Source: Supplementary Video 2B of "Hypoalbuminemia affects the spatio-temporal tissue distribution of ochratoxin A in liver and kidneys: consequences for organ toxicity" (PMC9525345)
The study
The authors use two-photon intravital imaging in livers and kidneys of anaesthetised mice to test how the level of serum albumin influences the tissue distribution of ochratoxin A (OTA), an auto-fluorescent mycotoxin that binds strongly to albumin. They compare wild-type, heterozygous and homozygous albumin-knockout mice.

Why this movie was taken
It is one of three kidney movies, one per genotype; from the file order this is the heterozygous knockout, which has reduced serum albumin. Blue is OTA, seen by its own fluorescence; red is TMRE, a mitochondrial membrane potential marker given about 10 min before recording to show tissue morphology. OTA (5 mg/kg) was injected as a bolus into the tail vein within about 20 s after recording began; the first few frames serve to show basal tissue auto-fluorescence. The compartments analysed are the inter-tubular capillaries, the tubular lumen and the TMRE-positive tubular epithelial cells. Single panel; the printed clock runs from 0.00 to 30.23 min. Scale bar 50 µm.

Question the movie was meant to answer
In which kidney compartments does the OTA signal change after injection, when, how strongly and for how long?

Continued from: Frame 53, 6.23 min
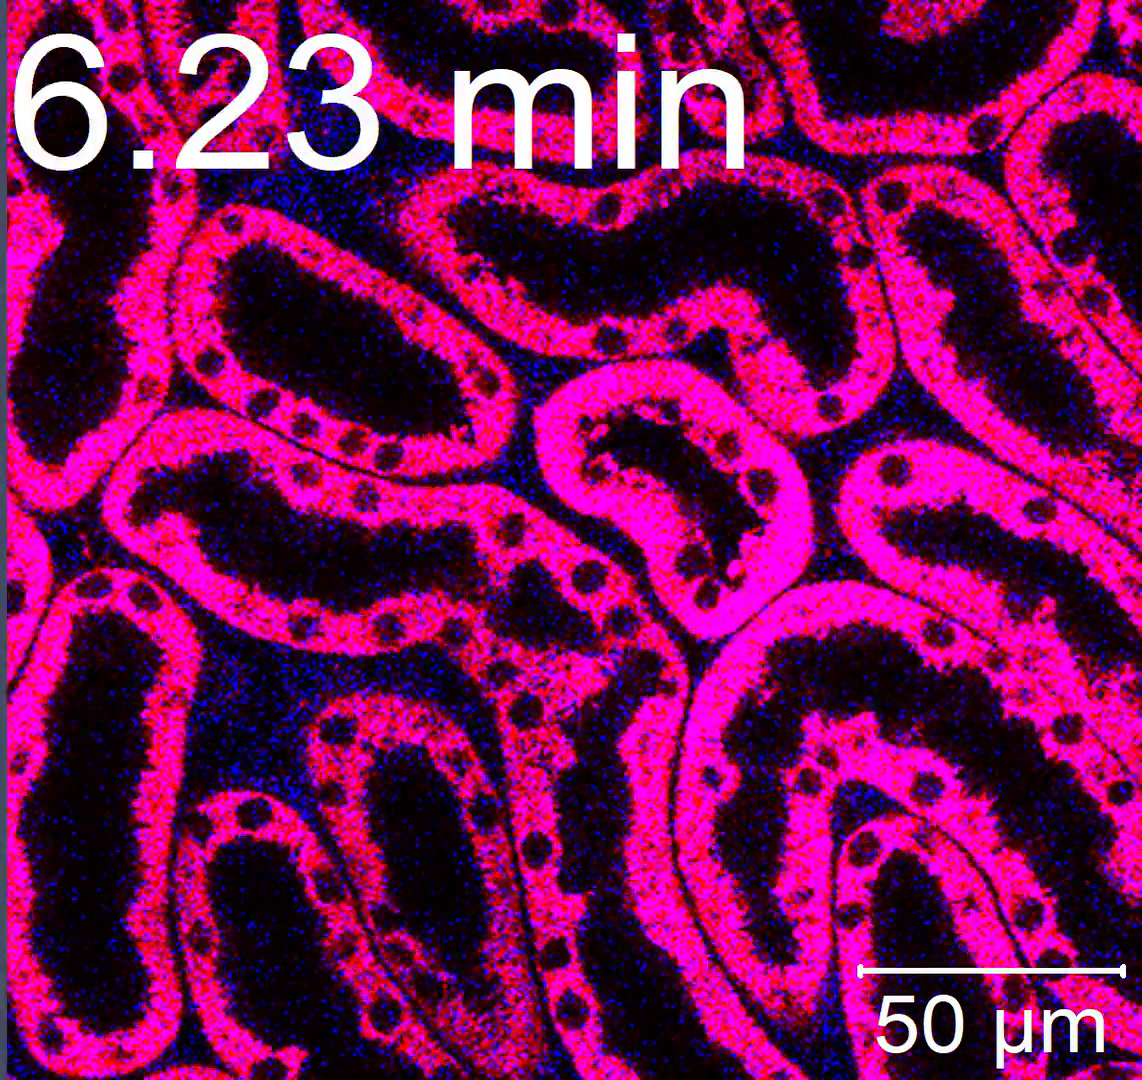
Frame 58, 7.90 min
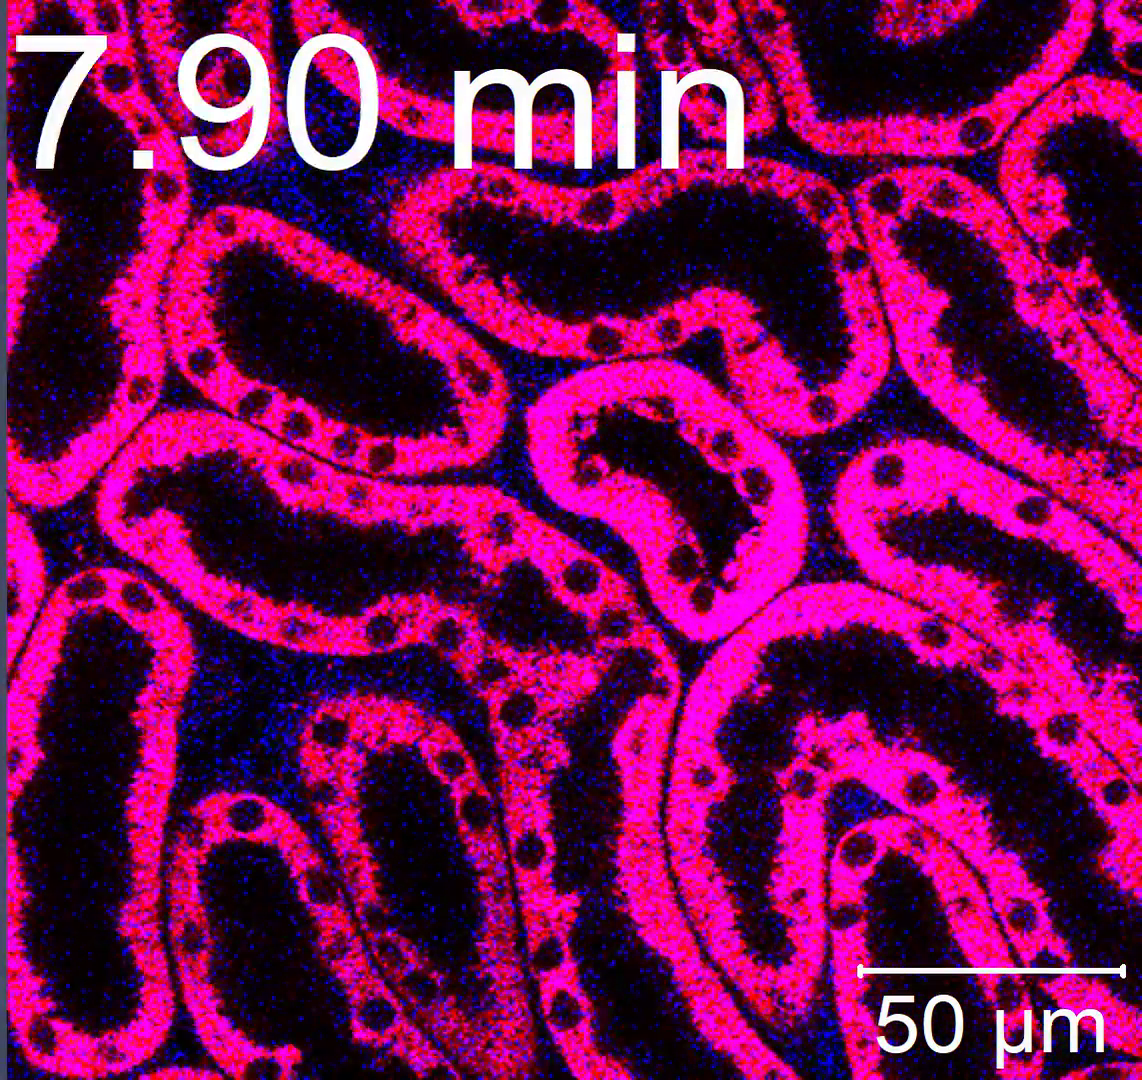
The kidney holds its circulating phase: plasma still brings OTA to the basal side of the tubules, and no transfer into urine or cells is visible. The inter-tubular capillaries remain above the lumens from 6.23 to 7.90 min with no fall beyond frame-to-frame noise, which again suggests a slowly declining, albumin-buffered pool. The lumens stay open with sparse speckle, and the epithelial OTA-channel signal does not rise relative to TMRE, so any uptake remains within autofluorescence.

At 7.23 min a thin, curved TMRE-positive profile appears in the wide vascular space and is gone by the next frame. It lies where a fainter ring-shaped outline with TMRE-positive spots was seen in earlier frames, so it is probably the edge of a resident endothelial or interstitial cell brought briefly into focus; a passing blood cell with energised mitochondria cannot be excluded.

The tissue mostly continues its slow one-way drift, by about 1 µm overall with a single half-micrometre reversal, so breathing adds little visible displacement. The tubules otherwise keep their shape and TMRE, giving no sign of early injury.

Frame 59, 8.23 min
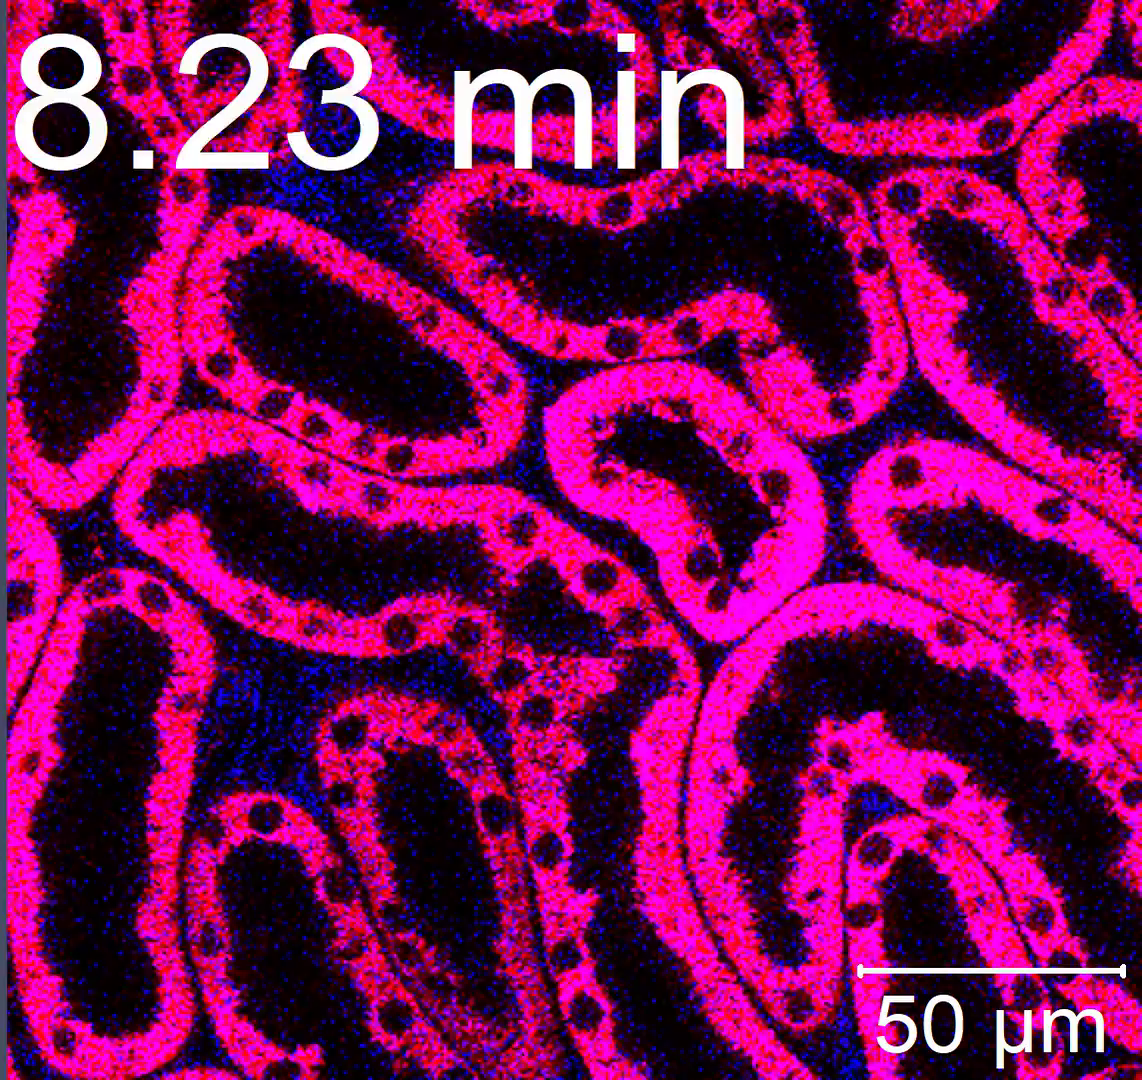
The kidney remains in its circulating phase, with OTA still in the blood and no visible transfer into urine or cells over these 20 seconds. The whole cortex moved sideways by about 3–4 µm, against the direction of the slow drift since 4.23 min, so this is probably another re-centring or settling like the one at that time. Nuclei, lumens and tubule junctions moved together, so this is bulk tissue motion with at most a slight depth change, not tubular swelling or a change in vessel calibre.

The inter-tubular capillaries still carry OTA above the lumens at similar strength. Mottled dark streaks in the wide vascular space are again arranged differently, which fits red cells passing through labelled plasma and suggests that perfusion, and so basolateral toxin supply, continues. The lumens stay open with sparse speckle, and the epithelium keeps its TMRE without a separable OTA gain. Eight minutes in, any filtration or uptake is still too small to resolve here, consistent with buffering by the remaining albumin.

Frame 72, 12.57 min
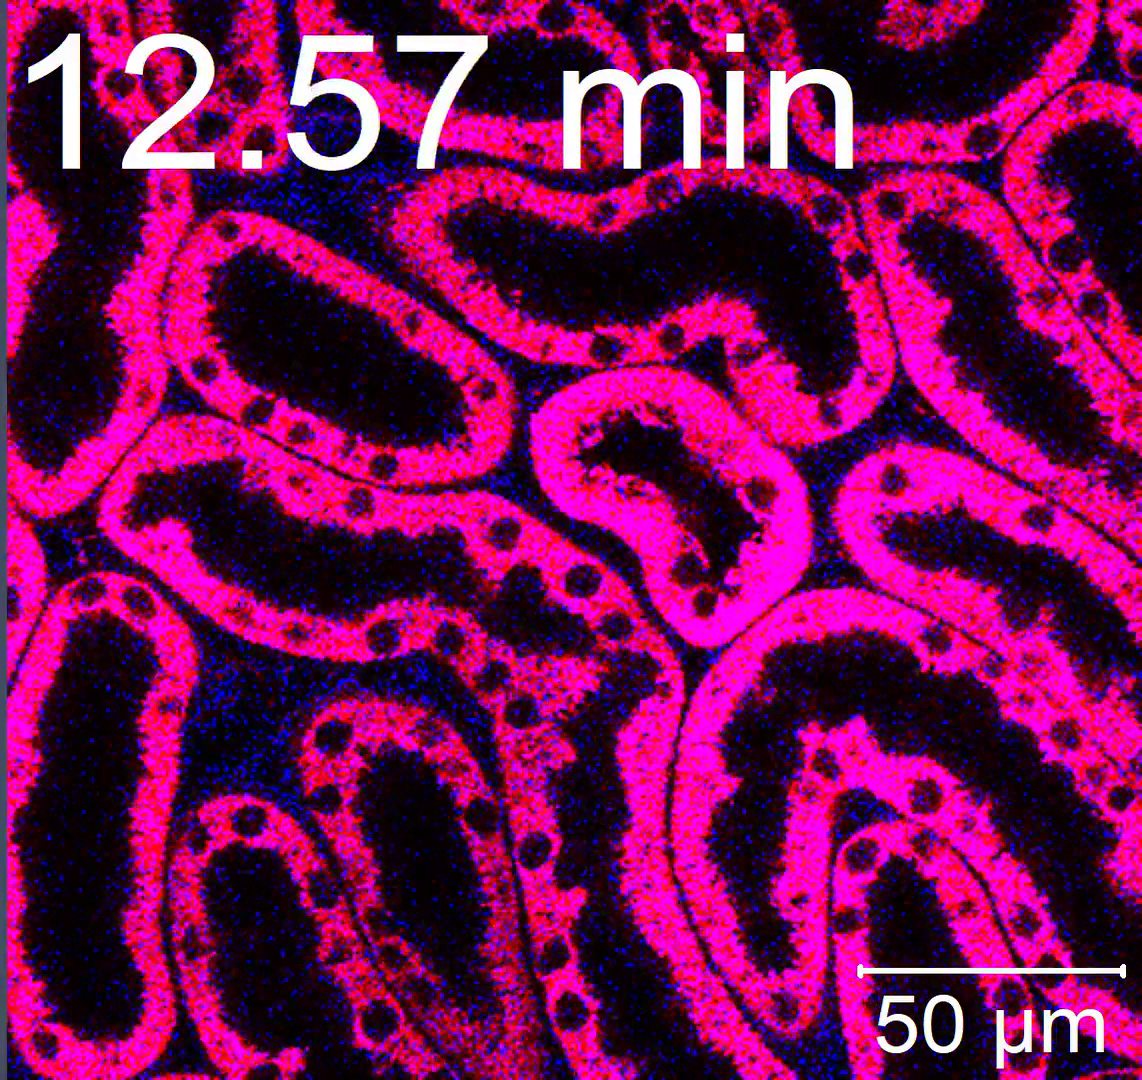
Plasma OTA now appears to be declining slowly. The wider inter-tubular capillaries look modestly dimmer at 12.57 than at 8.23 min. The loss is gradual and occurs in several vessels, which makes clearance more likely than a local flow change, although a slight depth shift could contribute. The capillaries still stand above the lumens, so the tubules continue to receive toxin from their basal side. A fall over minutes, rather than seconds, fits slow release from the remaining albumin and removal from the circulation, probably partly by other organs.

The toxin leaving plasma does not visibly accumulate here: the lumens keep their sparse speckle, and the epithelium shows no sustained OTA-channel gain. Filtration or uptake could still be too small or too transient to resolve.

The tissue drifts gradually by about 2 µm. Altered nuclear profiles and the more ragged apical edge of the compact central tubule probably reflect a slightly different section, while retained TMRE argues against widespread mitochondrial depolarisation.

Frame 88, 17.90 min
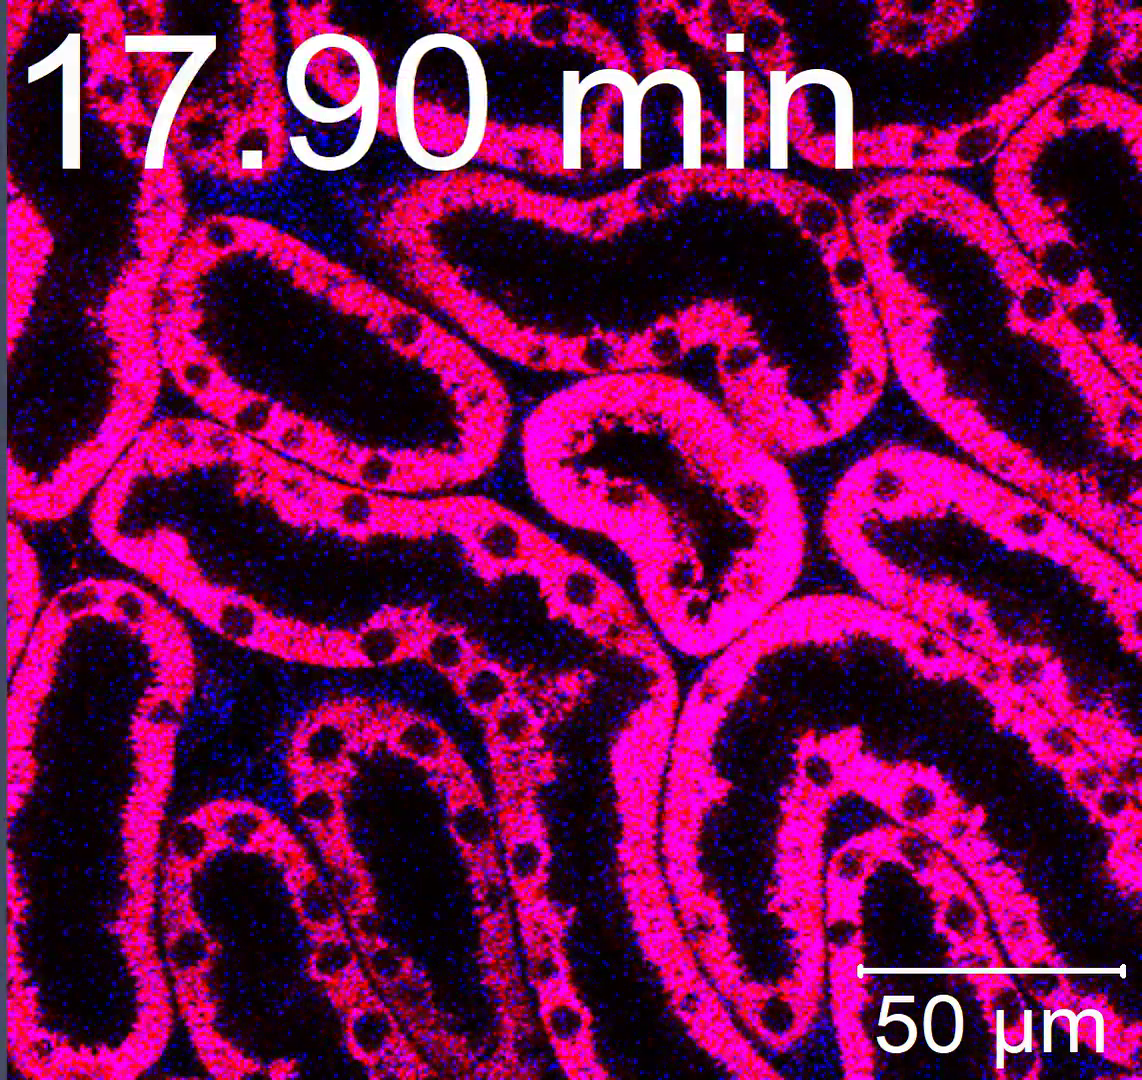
Plasma is still carrying OTA through the cortex almost eighteen minutes in, so the toxin's residence in blood is long. The inter-tubular capillaries stay above the lumens throughout. Any further dimming since 12.57 min is slight and uneven between vessels, which suggests that the decline continues slowly rather than accelerating. Flowing blood continually replaces the illuminated toxin, so bleaching is an unlikely cause. Probably albumin-bound OTA replenishes the small free fraction as other organs remove it.

The lumens gain no sustained signal, which argues against a delayed wave of filtered toxin, although dilute or rapidly reabsorbed OTA could be missed. The epithelium shows no gain either; its OTA-channel signal is mostly below display saturation, so a large uptake should have been visible, but a small one could be hidden under the autofluorescence.

From about 14.2 min the strip of TMRE-positive wall crossing the tubule bend beside the wide vascular space thins steadily, while the tissue drifts only about 1 µm sideways over the whole interval. Nuclei also change gradually in several tubules, so the section is probably sinking slowly through a tangentially cut wall. The compact tubule's ragged apical edge persists without progressive cell loss, and TMRE retention shows that mitochondria remain energised.

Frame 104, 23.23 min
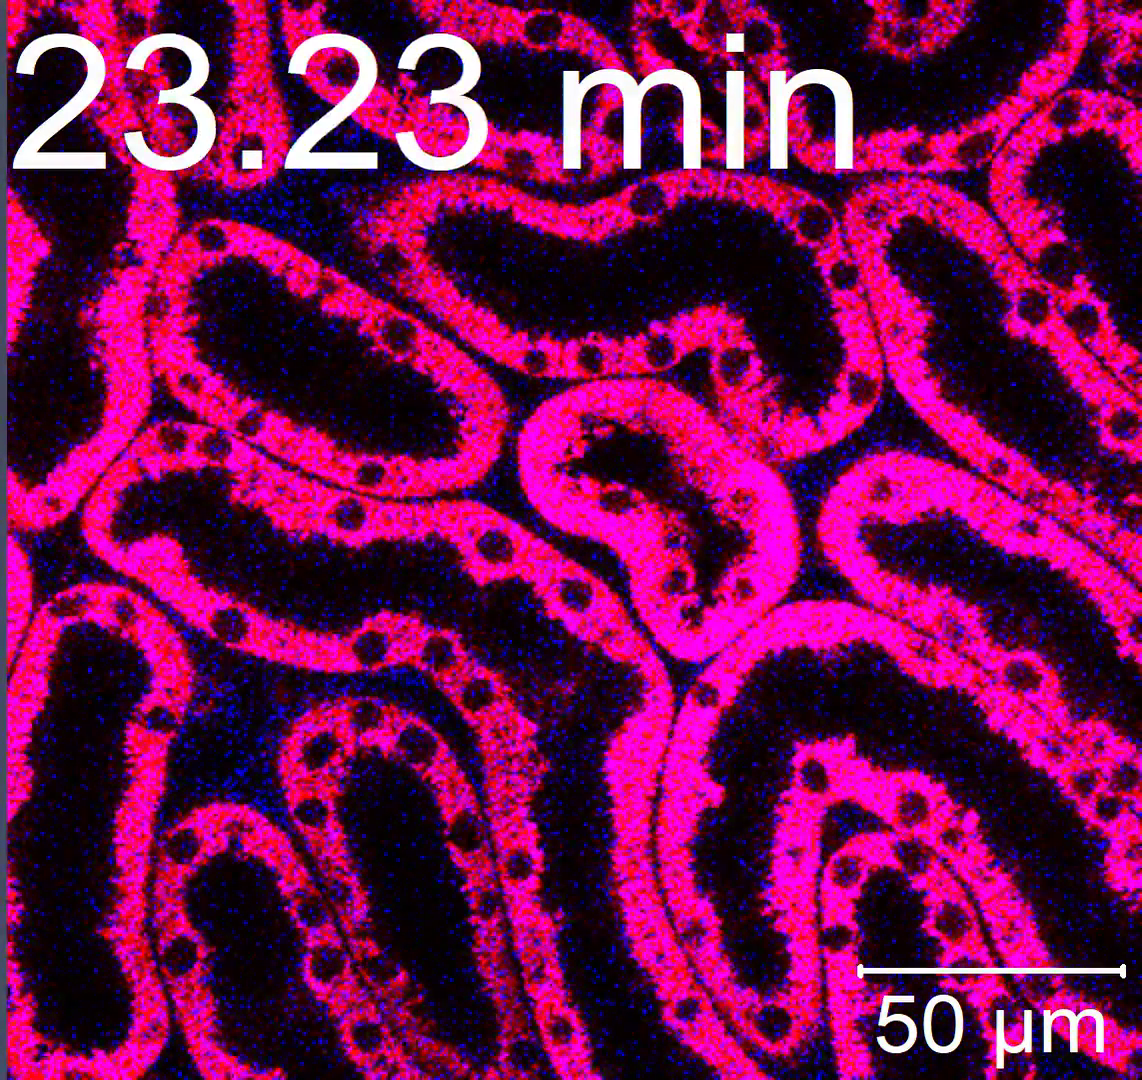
Plasma still supplies OTA to the cortex at 23 min, and its slow decline continues without visible transfer into urine or cells. The inter-tubular capillaries remain above the lumens and look at most slightly dimmer than at 17.90 min, a difference close to frame-to-frame noise. This persistence fits a long-lived pool bound to the remaining albumin, although only comparison with the other genotypes can show how much albumin contributes.

The tubule bending beside the wide vascular space continues to open its lumen in section: the strip of TMRE-positive epithelium crossing the bend keeps fading, fastest between 17.90 and about 19.3 min, and is only a faint, flickering patch by 20.57 min. Nuclei change in other tubules over the same period while the tissue moves only about 1 µm sideways, so the section has probably moved in depth off a tangentially cut wall. Cell loss or a surge in filtrate is unlikely.

The lumens keep sparse OTA speckle. The epithelium shows no separable OTA gain and retains TMRE, so there is still no sign of mitochondrial depolarisation.

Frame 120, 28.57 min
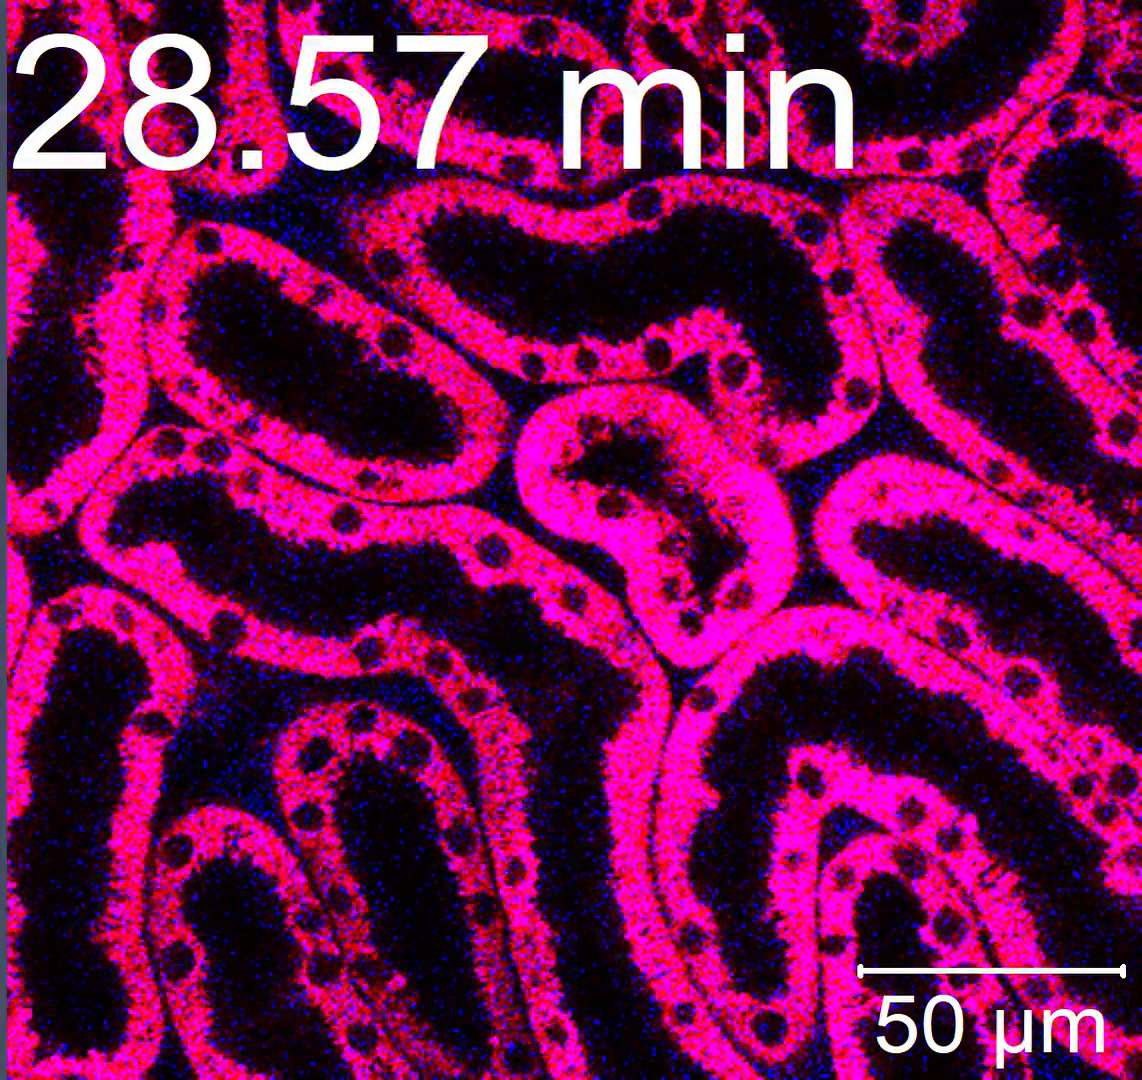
Plasma OTA is probably still falling slowly, and at 28.57 min blood remains the only compartment with a clear toxin signal. The wider inter-tubular capillaries look only slightly dimmer than at 23–24 min, close to frame-to-frame variation, but the change continues the gradual decline of the previous minutes. This fits continued clearance of a long-lived, partly albumin-bound pool, although the section also shifts slightly. They still stand above the lumens, so basolateral supply continues at a lower level.

The OTA leaving plasma does not visibly collect here: lumens keep sparse speckle and the epithelium shows no separable gain, so removal by other organs, or local transport too small to resolve, probably accounts for the decline.

At the bend beside the wide vascular space, the faint TMRE-positive patch flickers around 23.6–24.2 min and is nearly gone by 28.57 min. So smooth a loss, with no debris in the lumen and only slow tissue drift, fits a wall passing out of the section rather than cell loss. The epithelium otherwise keeps its TMRE, with no sign of widespread depolarisation.

